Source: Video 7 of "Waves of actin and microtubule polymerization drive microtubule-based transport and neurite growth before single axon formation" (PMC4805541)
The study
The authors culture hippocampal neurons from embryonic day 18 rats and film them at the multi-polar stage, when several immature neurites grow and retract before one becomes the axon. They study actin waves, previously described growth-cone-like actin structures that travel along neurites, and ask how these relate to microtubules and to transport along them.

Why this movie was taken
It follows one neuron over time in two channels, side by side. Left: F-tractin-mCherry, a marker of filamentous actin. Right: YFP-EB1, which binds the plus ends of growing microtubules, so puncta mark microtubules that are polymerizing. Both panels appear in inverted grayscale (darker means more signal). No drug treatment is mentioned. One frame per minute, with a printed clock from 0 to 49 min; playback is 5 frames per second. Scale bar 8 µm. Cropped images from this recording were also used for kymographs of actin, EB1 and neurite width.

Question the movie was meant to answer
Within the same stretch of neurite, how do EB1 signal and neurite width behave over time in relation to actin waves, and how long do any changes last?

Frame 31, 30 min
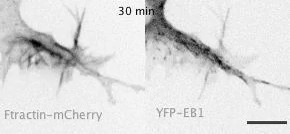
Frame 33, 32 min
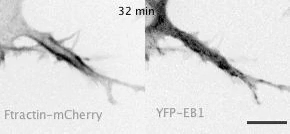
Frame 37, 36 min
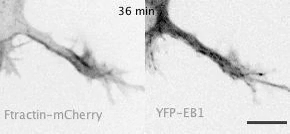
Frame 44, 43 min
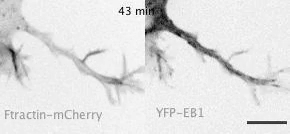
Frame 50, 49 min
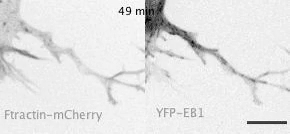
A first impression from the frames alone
A spike entered by a bright EB1 streak later becomes the fourth wave's exit route. Frames: at 36-37 min an unusually strong EB1 streak lies in a new spike at the fork. From 39-41 min F-actin concentrates in the upper prong in that place, and by 44-47 min a dense cable runs through it out of view, while the downward prong stays actin-poor. By contrast, the process that carried EB1 at 33-34 min was lost by 35 min. Inference: early microtubule entry at the fork may bias which branch receives wave actin. Identity of spike and prong is likely but not continuously proven, and this is one case.

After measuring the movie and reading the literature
One microtubule streak cannot show wave routing
In one cell and one fork crossing, a bright growing-microtubule mark entered a new spike as the actin wave arrived on that side, but the neighbouring branch had far more growing microtubules and was bypassed, so whether such a mark steers the wave remains untested.

What could not be tested comes first. This is one cell and one wave crossing one fork. At one frame per minute the spike cannot be followed into the later prong, no other movie of the paper carries EB1, and nothing perturbs microtubules at a fork. Cause is untested.

The question is what decides which branch an actin wave enters. The first reader saw a bright EB1 streak, marking a growing microtubule, in a new spike at 36-37 min, saw actin use that side later, and inferred that microtubule entry biases the route.

The streak is real: at 36 min it is the sharpest EB1 feature in the frame, over modest actin. Actin then rises on the upper side and stays high, and a cable leaves through the upper prong at 44-47 min. The sequence is looser than described. Upper-side actin is already rising at 35-37 min, and EB1 and actin match best without delay. At 38 min the spike is a broad, EB1-poor sheet, and the split point then slides along the older branch and back.

As a predictor of branch, EB1 fails in the one crossing available. Before the wave arrived, the older middle branch carried distal EB1 of 223-283, against 2-23 above it, yet its actin stayed at 113-218 while the upper prong reached 851.

A narrower version, that entry into a new spike helps it last, gives mixed counts. Along the proximal shaft, 3 of 17 protrusion-frames with a comet were still occupied 3-6 min later, against 20 of 47 without. Near the fork and beyond it is 30 of 33 against 18 of 36, which goes against my reading. Protrusions with comets there were also about 3.5 times larger, and the same structures recur in successive frames, so size or permanence could explain it. I did not match for size. The count speaks to persistence, not to a choice between branches.

I lean towards a simple account: the wave builds a protrusion, growing microtubules enter with it, and it happens to last. This is inference.

The paper shows EB1 rising with waves, comets stopping at the wave front, comets fanning into a side protrusion, and dependence of waves on microtubules. Its kymograph of this recording follows a single axis. Microtubule entry into young protrusions, with some later lost, is established in axon branching, and a microtubule-to-actin link is known at this stage. What is left as new is a single episode. Imaging many forks every few seconds, with size-matched protrusions, would decide it.

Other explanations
1. EB1 entry into a new spike biases the route. FOR: fork-region counts above; order at 36-37 min; general dependence of waves on microtubules (Figure 8). AGAINST: EB1-rich middle branch and comet-bearing stub were bypassed (stub actin rose only transiently); proximal counts opposite; one crossing. About 12%.
2. Spike and later prong are different structures, or a sliding fork changes what 'upper prong' means. FOR: sheet stage and moving split point. AGAINST: an upper process is visible at the same general site in most later frames. About 23% as the main account; can coexist with the leading one.
3. Bleed-through or shared volume. FOR: EB1-actin pixel correlation is often 0.6-0.88 in the upper region, so diffuse EB1 and the lag-0 match are partly non-specific. AGAINST for the streak: correlation 0.28 in frame 37, with EB1 far above actin. About 5%.

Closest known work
Nearest: PMC4805541 (source, opened): same recording; EB1 rises with waves, waves need microtubules. Left over: one unrepeated fork crossing with an EB1-marked spike.
PMC8440873 (review, opened at passages): actin protrusions form first, microtubules enter some and help stabilise them, and invaded branches can regress. Same: entry with unequal fates. Differs: collateral axon branches, no travelling wave.
PMC5575062 (opened at passages): hippocampal neurons at stages 2-3; microtubule stability and plus ends go with faster actin treadmilling. Differs: growth cones, not wave routing at a fork.
PMC13538037 (opened at passages): waves enter one neurite and microtubule-based protrusion follows; microtubule advance alone is not sufficient. Differs: neurite, not fork.
PMC5478281 (abstract only): zippering between axons, similar to the moving split point.
PMC5372798 (abstract only): neurite width and wave interval.

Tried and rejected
Branch-summed lags: no EB1 lead. Block regression: comet contrast about 0 at 1 min, rising to 0.18 at 8 min (interval 0.04-0.30); mean EB1 positive at all lags. By region: proximal -0.10 to 0, upper fork positive, lower right 0.05-0.17 with intervals spanning zero. Protrusion-level count: opposite signs proximally and near the fork, so my earlier draft, which relied on proximal blocks, was too strong. Upper EB1 exceeds middle EB1 in several frames only after actin has entered (for example 40 and 44-47). Drift about 2 px over the movie, channel offset about 0.5 px; no repeated frames. Videos 2 and 8 viewed as sampled frames only.

